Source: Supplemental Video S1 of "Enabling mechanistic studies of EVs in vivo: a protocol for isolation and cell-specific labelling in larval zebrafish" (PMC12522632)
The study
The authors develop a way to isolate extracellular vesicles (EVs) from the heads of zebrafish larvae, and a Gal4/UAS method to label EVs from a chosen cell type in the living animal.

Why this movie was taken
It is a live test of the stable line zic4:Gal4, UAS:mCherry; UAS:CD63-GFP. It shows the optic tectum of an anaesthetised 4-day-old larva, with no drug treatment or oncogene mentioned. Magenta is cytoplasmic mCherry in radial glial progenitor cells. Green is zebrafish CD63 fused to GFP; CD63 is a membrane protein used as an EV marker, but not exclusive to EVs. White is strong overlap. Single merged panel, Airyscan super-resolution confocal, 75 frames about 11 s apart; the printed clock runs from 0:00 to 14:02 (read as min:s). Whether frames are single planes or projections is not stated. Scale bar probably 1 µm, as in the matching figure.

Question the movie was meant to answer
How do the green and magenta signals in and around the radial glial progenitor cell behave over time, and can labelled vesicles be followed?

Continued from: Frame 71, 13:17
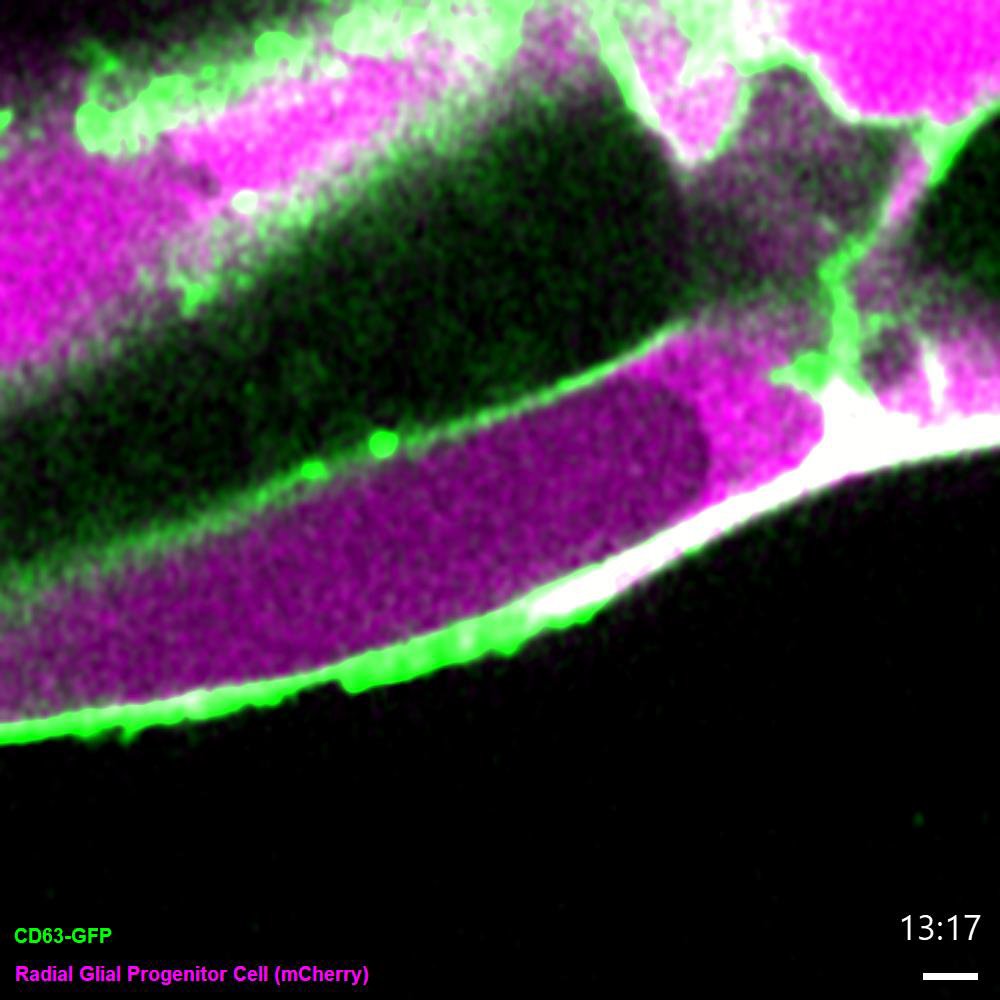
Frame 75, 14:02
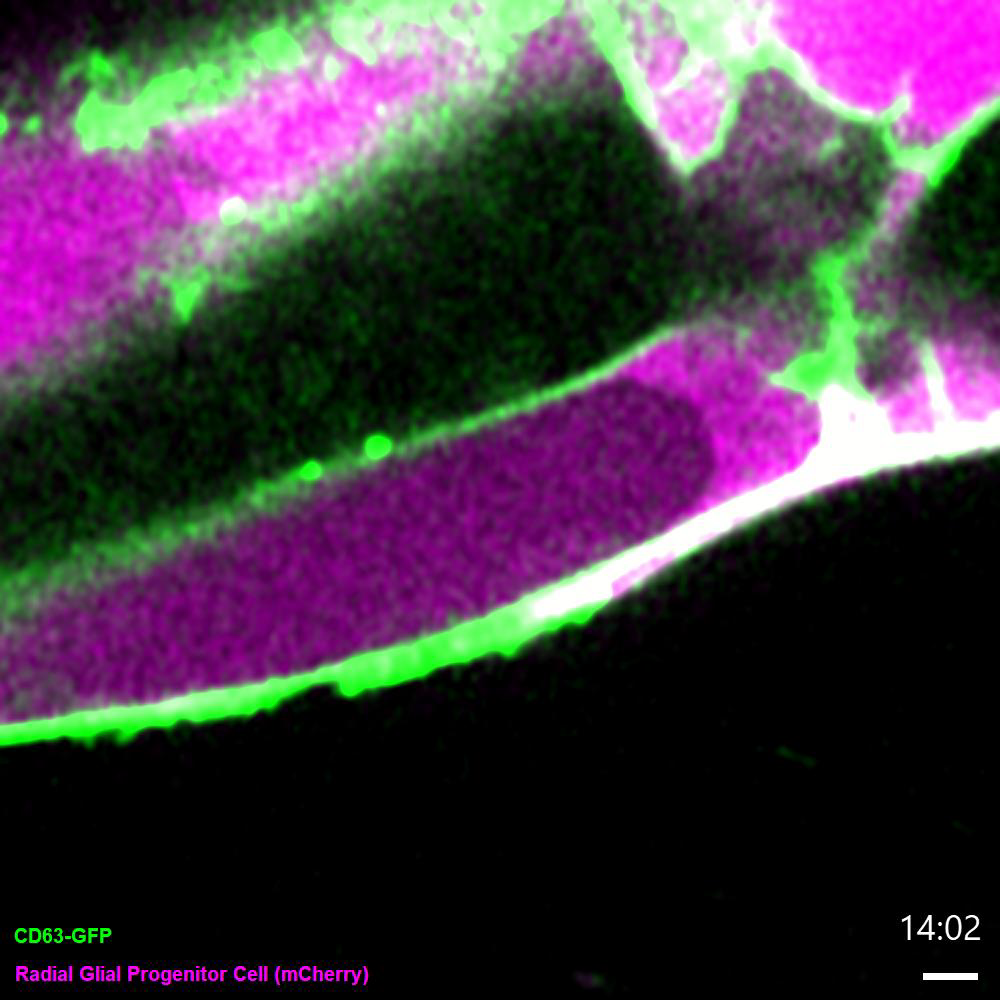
The brightly filled neighbour reveals a CD63-lined boundary at its lower corner, first as a short spur at 13:51 and by 14:02 as a forked line reaching inward and partly marking off an mCherry-containing pocket about 1 µm wide. The pocket stays open to the rest of the cell. Faster membrane folding is possible, but a slightly different section through an adjoining process seems likelier. The mCherry-rich sliver inside the thick band beside the progenitor, present since the start and faint for the past two minutes, becomes clearer again from about 13:29, supporting overlapping glial processes.

The progenitor itself barely changes: its nucleus keeps its rounded end and both margin thickenings remain attached. At 13:51 a spot about 0.25 µm across, rich in CD63 signal, appears in its cytoplasmic cap, but it is gone by 14:02. It could be an endosome passing through the plane, or noise; its fate is unknown.

A streaked CD63 speck crosses the dark region at 14:02, slanted like most earlier ones, again without a source. Across the movie, CD63 reports stable and changing membranes, a few specks that can be followed for minutes in unlabelled tissue, and moving particles in the dark region, but no vesicle is followed from release to uptake.

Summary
Radial glial progenitors line the tectum and serve as both stem cells and scaffold. Here cytoplasmic mCherry fills their interiors and CD63-GFP reports their membranes, and in principle endosomes and released vesicles. From 0:00 one elongated progenitor nearly holds its position and outline, while the thick band beside it thins from about 2.3 to 1 µm at its widest and separates into CD63-lined layers, probably overlapping glial processes. The progenitor's interior resolves from about 4:53 into a dimmer probable nucleus and a brighter cytoplasmic cap, and by 14:02 the nuclear edge has moved about 0.9 µm further into that cap. Two CD63-rich thickenings, clear by 3:36, stay on its margin and end up closer together. Neighbours change more: the paired cells' notch deepens by 1:48, the smaller becomes a wedge by 11:20, and another neighbour's membrane forms a wedge, prongs and then a rounded cap between 3:36 and 7:25. Some membrane remodelling is plausible, but shape changes in several cells at once fit a slowly shifting optical section. The nuclear mCherry falls smoothly by more than half after 5:05 while weak CD63 signal in the tissue changes little, so bleaching is the likelier cause of the dimming and helps explain why hidden compartments appear.

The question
The movie answers partly. mCherry stays mostly within labelled cells and their processes, while CD63 marks margins, shared borders and tufts (0:00, 7:25, 14:02). Membrane-associated CD63 spots can be followed for minutes, best in the progenitor's margin thickenings (3:36 to 14:02) and a 0.5 µm body on a neighbour (6:50 to 14:02), but they never visibly detach, so they may be membrane domains or endosomes. A few mCherry-free CD63 specks in unlabelled tissue can also be followed, one from 0:00 to 1:48 and another from 1:26 to about 4:20, moving under 0.5 µm; they could be EVs or fine processes. Free specks cross the dark region (3:36, 7:02, 14:02), where streaking suggests motion during the scan, yet each lasts too briefly to link reliably between frames. No release, transfer or uptake is seen. CD63 is not exclusive to EVs, and saturation, bleaching and probable focal drift limit interpretation, so EV identity remains unproven.

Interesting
1. The progenitor's side facing the dark region carries a thick, bumpy CD63-rich layer that looks increasingly poor in mCherry, while its opposite margin is thin (7:25 to 14:02). This could mean polarised CD63 delivery, folded surface membrane or overlapping processes. The asymmetry is clear; its cause is uncertain. Unsaturated z-stacks with apical markers, a general membrane reporter and electron microscopy would separate these.

2. The paired margin thickenings persist, but the longer one shortens to a round spot, the other slides along the margin, and their centres come roughly 0.5 µm closer between 7:25 and 14:02. They could be anchored membrane domains, contact sites or docked endosomes. I am confident they persist, but not of their identity. Rab5/Rab7 markers, a pH-sensitive CD63 reporter and fast z-stacks would test this.

3. Streaked specks could be CD63-bearing vesicles carried by ventricular fluid. They far outnumber mCherry specks and nearly all elongated ones slant the same way, so directed movement of real particles is likely; directional fluid movement between ventricles is known in younger zebrafish larvae [PMC4915066]. Confidence in vesicle identity is low, because neither the ventricle nor the specks' source is confirmed, and one at 9:11 also carries mCherry. Ventricular dye, reporter-negative siblings and faster imaging with flow altered would test it.

